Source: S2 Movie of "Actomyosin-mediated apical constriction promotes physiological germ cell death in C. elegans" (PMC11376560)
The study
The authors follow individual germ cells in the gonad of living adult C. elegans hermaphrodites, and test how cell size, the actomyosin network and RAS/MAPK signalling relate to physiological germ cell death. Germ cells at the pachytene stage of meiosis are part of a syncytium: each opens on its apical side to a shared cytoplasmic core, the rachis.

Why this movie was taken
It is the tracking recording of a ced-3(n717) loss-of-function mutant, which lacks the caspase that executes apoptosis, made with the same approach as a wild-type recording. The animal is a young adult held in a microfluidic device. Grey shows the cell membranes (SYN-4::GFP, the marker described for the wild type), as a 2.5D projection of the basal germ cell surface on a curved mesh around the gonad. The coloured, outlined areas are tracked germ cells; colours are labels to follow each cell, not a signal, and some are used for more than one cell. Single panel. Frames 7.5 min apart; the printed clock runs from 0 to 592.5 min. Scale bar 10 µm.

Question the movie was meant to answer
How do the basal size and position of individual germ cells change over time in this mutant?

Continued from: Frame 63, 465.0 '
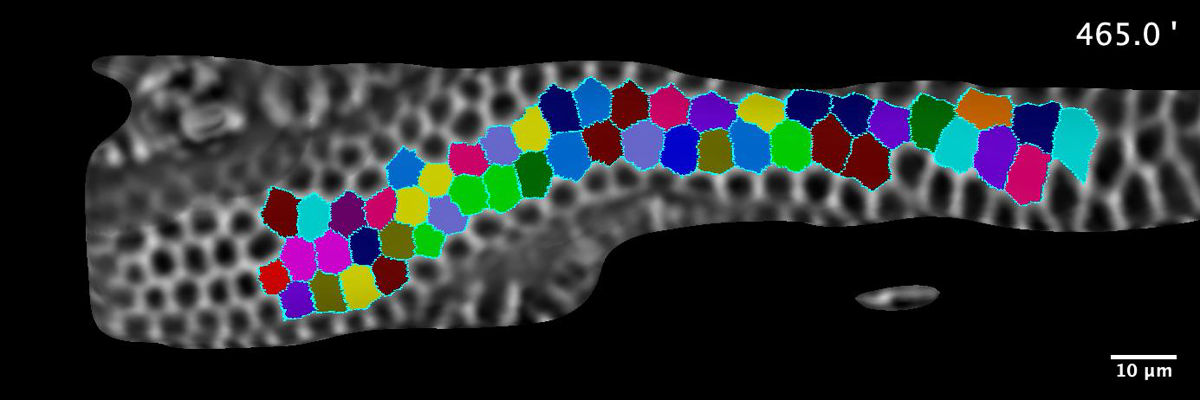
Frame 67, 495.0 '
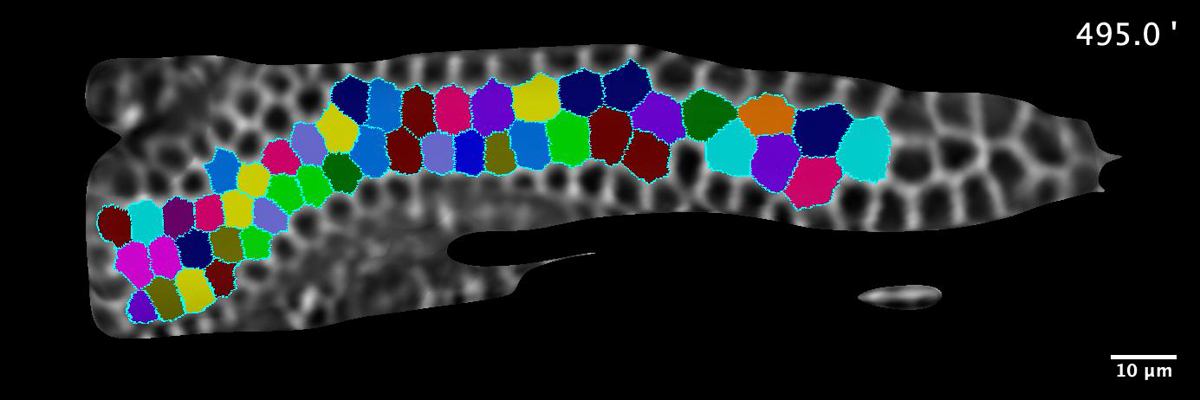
The gonad makes its largest excursion so far toward the blunt edge, buckling mainly where the arm slopes. The sheet barely moves until 480 min, then the near end travels about 8 µm and the far end 13 µm in one step, followed by roughly 19-21 µm in the next. The tracked strip shortens by about 6%. Most of this loss falls on the slope, while cells in the far third broaden slightly. Posture or organ pressure probably drives it; if proximal lies beyond the far end, this motion opposes meiotic progression.

Two further neighbour exchanges accompany the loading, one at the top of the slope by 480 min and one toward the far end by 487.5 min. As before, upper-row cells end up displaced toward the blunt edge relative to the lower row, so part of the strain is taken up by slip between rows.

Upper-row cells toward the far end gain basal area as an untracked row appears above them, so rotation into view explains their growth more simply than inflow from the rachis.

The shrinkage candidate stays near 20 µm² through 487.5 min without collapsing further. Its label then disappears as it reaches the surface limit, leaving its fate unresolved. No corpse is visible, and the other tracked cells persist.

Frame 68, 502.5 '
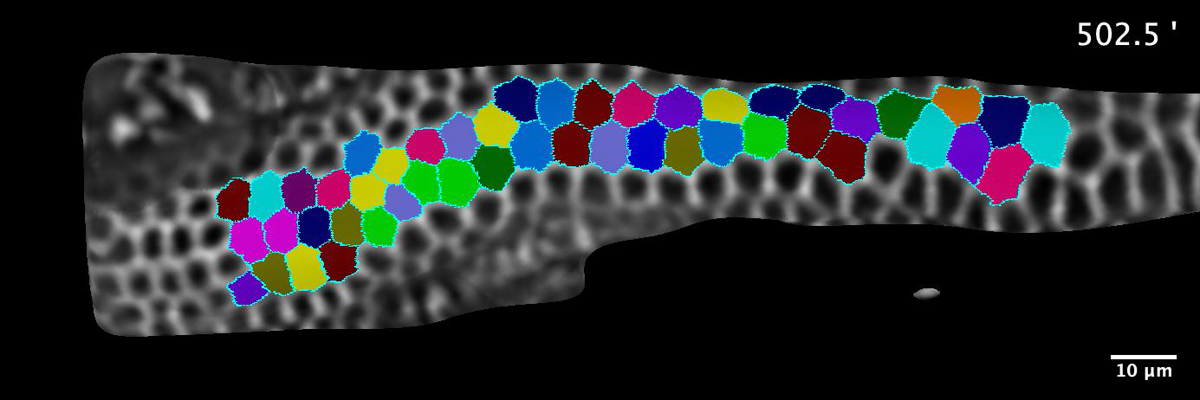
The germline springs back from its great excursion, and the sheet stretches as it does so. In 7.5 min the near end travels about 18 µm away from the blunt edge and the far end about 28 µm, so the tracked strip lengthens by about 8%. Most of the gain falls on the slope and mid-arm, which had buckled on the way in; the cells there broaden along the arm and the kink opens. This is the presumed proximal direction, but one-step recoil points to body or organ movement, not meiotic progression.

Two upper-row cells toward the far end, broad at 495 min, now collapse to slivers at the surface margin while the untracked row above them disappears. That supports rotation over rachis exchange for their earlier growth.

Intact, regular rows of small cells reappear behind the strip. An intact, unlabelled small cell sits exactly where the shrinkage candidate was, beside the same two tracked neighbours, and the untracked cells around it match those seen before. It is almost certainly the candidate, alive in the sheet: it lost its label, not its life. All tracked cells persist.

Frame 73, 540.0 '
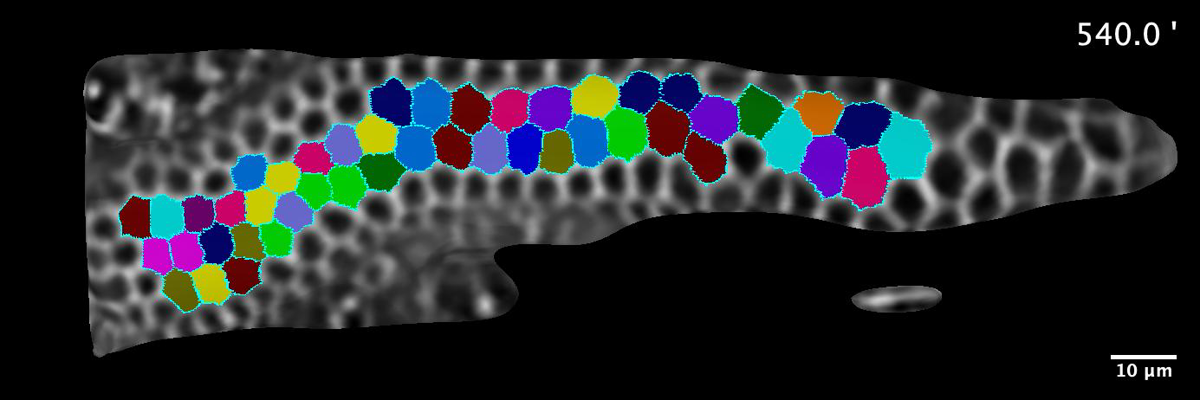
The germ-cell sheet is squeezed first from its near end, then from its far end, before sliding toward the blunt edge. By 510 min the near end jumps about 12 µm away from that edge while the far end stays put, shortening the strip by 9%. Membranes there also smear, so the animal probably moved during imaging, making cell shapes at that time unreliable. The strip rebounds, then its far end is hauled roughly 16 µm toward the blunt edge by 532.5 min. The near end follows only in the last step, leaving the strip about 5% short. Body or organ pressure explains this start-stop motion better than meiotic progression.

The two sliver-like upper-row cells broaden again by 517.5 min, as expected if the gonad rotates.

The lowest row flattens at 532.5 min, then largely recovers. Its outermost tracked cell loses its label then, at the lower margin. It had been small for some time, about 20-25 µm² against about 33 µm² near 300 min, so it is a second candidate for slow shrinkage; rotation toward the margin could also reduce its visible face. An intact cell lies in about its place at 540 min. The first candidate, still unlabelled, also remains as an intact cell beside the strip. No corpse is visible, and the other tracked cells persist.

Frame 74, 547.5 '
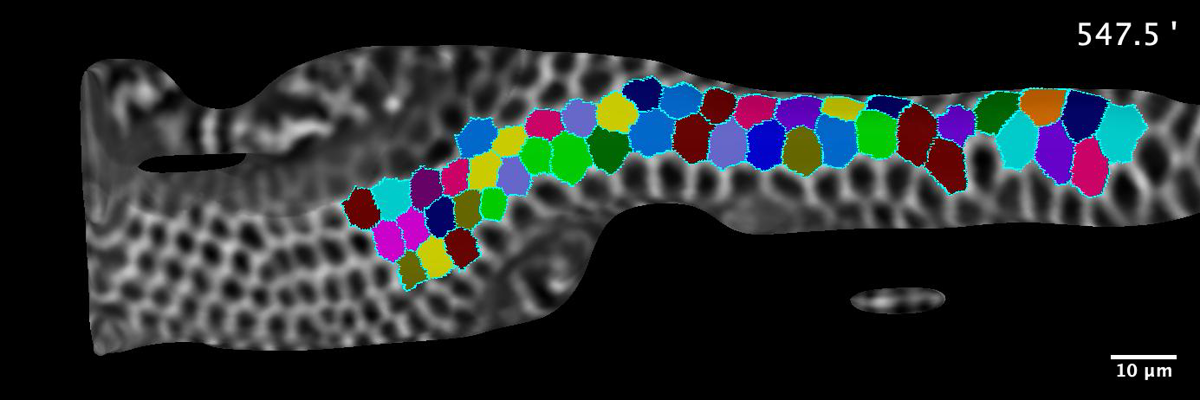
The gonad arm makes its largest single-step excursion yet, away from the blunt edge, carrying the connected germ cells with it. The near end travels about 35 µm, the far end about 33 µm and mid-arm cells up to 38 µm. Mid-arm therefore stretches by about a tenth while the far third is compressed by about as much, leaving slope and total length almost unchanged. Body or organ movement probably drags the syncytium: in the wild-type recording, distal tracked cells advance toward the bend by only about 2.5 µm per hour.

Most upper-row cells toward the far end flatten at the surface margin, as expected if the gonad rotates. Of two adjoining ones, one becomes a sliver and the other loses its label, the lower-row cell beneath it now reaching the margin; it has probably rotated out of sight. In the lowest row one cell loses nearly a third of its basal area while its neighbours lose little, although the slope has returned, so bending alone does not predict area; local compression or rachis outflow remain possible.

A broad sheet of regular, small cells is exposed behind the strip, strengthening the distal-to-proximal size gradient. The bright spot nearby lies in disorganised tissue outside this sheet; no clear germ-cell corpse is visible.

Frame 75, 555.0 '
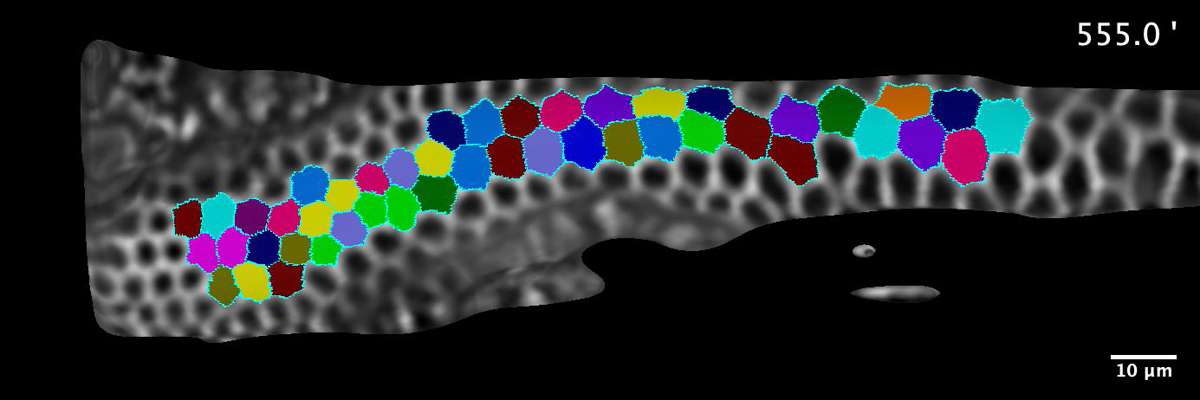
The gonad arm swings back toward the blunt edge, undoing much of its record excursion, but the syncytium is strained unevenly on the way. The near end and mid-arm travel about 25-29 µm and the far end only about 18 µm. The far third therefore stretches by about a fifth while the slope keeps its length, lengthening the strip by about 8%. Body or organ movement again explains this speed and reversal better than meiotic progression.

Most upper-row cells that had flattened toward the far end regain broad basal faces, favouring gonad rotation over refilling from the rachis. The one whose label was lost at 547.5 min is not relabelled; unlabelled germ cells occupy the margin there, without a gap or corpse. The lowest row near the blunt edge changes little, although the rows have swung level; earlier levelling went with basal loss, so bend alone is a poor predictor of area.

The unlabelled cell taken for the first shrinkage candidate is still present and intact beside its old neighbour. Intact germ cells now appear above the slope, and large ones beyond the far end. No further label is lost.

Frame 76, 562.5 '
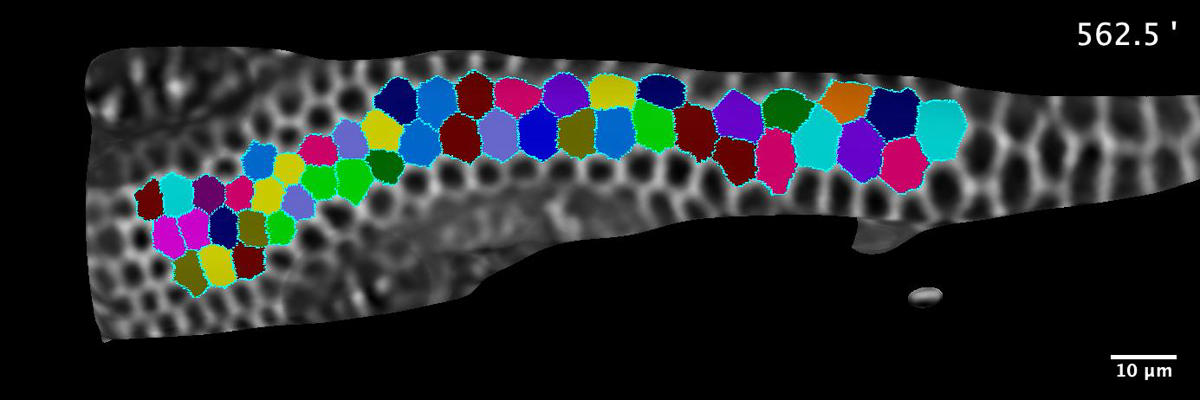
The gonad arm keeps drifting toward the blunt edge, but more slowly, and the syncytium gives back part of its last stretch. The near end travels about 6 µm and the far end about 9 µm, shortening the tracked strip by roughly 3%, mostly in the far third. Cells there grow taller across the arm, as expected if they are compressed, or if rotation brings more of each into view. Body or organ movement remains the likeliest driver.

One cell at the lower edge of the slope loses perhaps 30% of its basal area, while adjoining cells hold theirs or broaden slightly. Because bending should affect neighbours alike, outflow to the rachis is possible, although a redrawn outline or local tilt could explain a single step.

A lower-row cell toward the far end is now labelled; it was already present, intact and unlabelled at 555 min. This supports reading missing labels as tracking gaps. No label is lost, and no corpse is visible.

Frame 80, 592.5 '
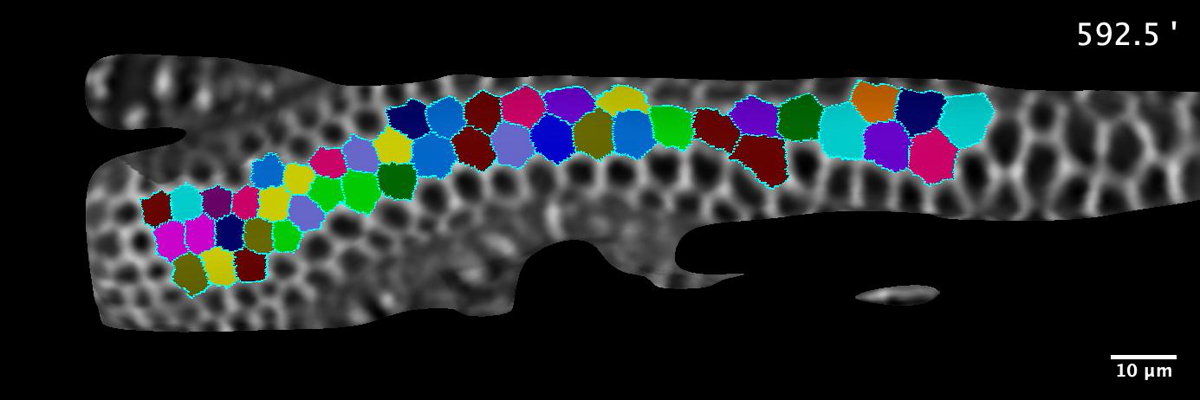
The syncytium stretches, swings both ways and relaxes almost to its earlier length. By 570 min the far end moves about 8 µm away from the blunt edge and the near end about 3 µm toward it, lengthening the tracked strip by about 9%. The sheet then slides toward that edge, jumps some 11-12 µm back by 585 min and eases toward it again, ending about 2-3% longer than at 562.5 min. Body or organ pressure remains the likeliest driver.

The cell at the lower edge of the slope regains its basal area by 577.5 min, so its loss was not progressive shrinkage. An upper-row cell at the margin is broad at 570 min and unlabelled at 577.5 min; so abrupt a loss from full size suggests that it rotated out of sight. A lower-row cell loses its label but remains intact.

Over this recording, single-frame size changes were mostly reversible, but a slow divergence lies beneath them: tracked cells near the blunt edge end about a sixth smaller than in the first 150 min, one of them by about a third, while far-end cells hold or gain slightly. Outflow, tilt or declining health after hours of imaging could explain it. No tracked cell visibly becomes a corpse. Any slow meiotic advance remains unresolved.

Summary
Pachytene germ cells form one syncytium, partitioned at their sides and base but open to the rachis, so volume could in principle pass between them. The sheet stayed closed while the gonad arm repeatedly bent, stretched and recoiled, but it was not purely elastic: most neighbours stayed together, yet at least seven lasting exchanges occurred in mid-arm and toward the far end (about 90, 217.5, 375, 442.5, 480 and 487.5 min), mostly as the upper row slipped toward the blunt edge relative to the lower. One-step compressions reached about 11% at 202.5 min and 15% at 442.5 min. The largest single-step excursion, roughly 33-38 µm, came at 547.5 min and was largely undone by 555 min. Body movement or pressure from neighbouring organs probably drove this, since distal cells in the wild-type recording advance only about 2.5 µm per hour. The surviving strip ended within about 4% of its original length but about 15-22 µm nearer the blunt edge, opposite to the presumed proximal direction. The views at 30 and 195 min repeat those at 22.5 and 180 min, so they carry no information of their own. No tracked cell visibly became a corpse, although ten of the 55 original tracks had ended.

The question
Partly answered. Single-frame size changes were mostly reversible: a far-end cell narrow at 240-262.5 min was broad by 277.5, and a slope-edge cell small at 562.5 recovered by 577.5 min. Beneath them, near-end cells averaged about 30 µm² until roughly 380 min and about 25 µm² in the last hour, one falling by about a third, while far-end cells held or gained slightly. One near-end cell shrank to about 20 µm² by 442.5 min and lost its label at 495 min, but an intact cell in its place, beside the same neighbours, was still there at 555 min, so it almost certainly survived. Two upper-row cells, slivers at 502.5 min, recovered and then lost their labels at the margin (547.5 and 577.5 min). Position changed collectively, with limited slip between rows; meiotic advance was hidden by gonad movement. In the wild-type recording, seven asterisk-marked cells, most of them near the bend, shrank to less than half their area and lost their labels within about six hours. No tracked mutant cell did so in ten. That fits blocked elimination, but these are single animals, and the mutant's most proximal cells were not tracked. In other work shrinkage near the bend persists after ced-3(RNAi) (PMC8548275), so absence of deep shrinkage here may reflect which cells were tracked.

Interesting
1. Germ cells are small and crowded near the blunt edge and larger toward and beyond the far end, where the arm tapers at 495 and 540 min. The wild-type recording and published volumes (PMC8548275) have the same distal-to-proximal gradient, so the direction is likely. Nuclear staging with DAPI or a synaptonemal-complex marker would confirm it.

2. The far third stretches by about a fifth in 7.5 min (555 min) without visible rupture, yet strong squeezes leave lasting neighbour exchanges (375, 442.5 min). Partitions and the actomyosin lining of the rachis may act elastically up to a limit and then yield. I am confident of both recovery and exchange, less so of the mechanism. Mild myosin depletion, with simultaneous body and gut imaging, could test it.

3. Near-end cells shrink slowly after about 390 min while far-end cells do not. Strip length and position do not account for it, but outflow to the rachis, tilt and declining health during long imaging all could. Full cell volumes and rachis-opening diameters, compared with an equally long wild-type recording, would separate these.

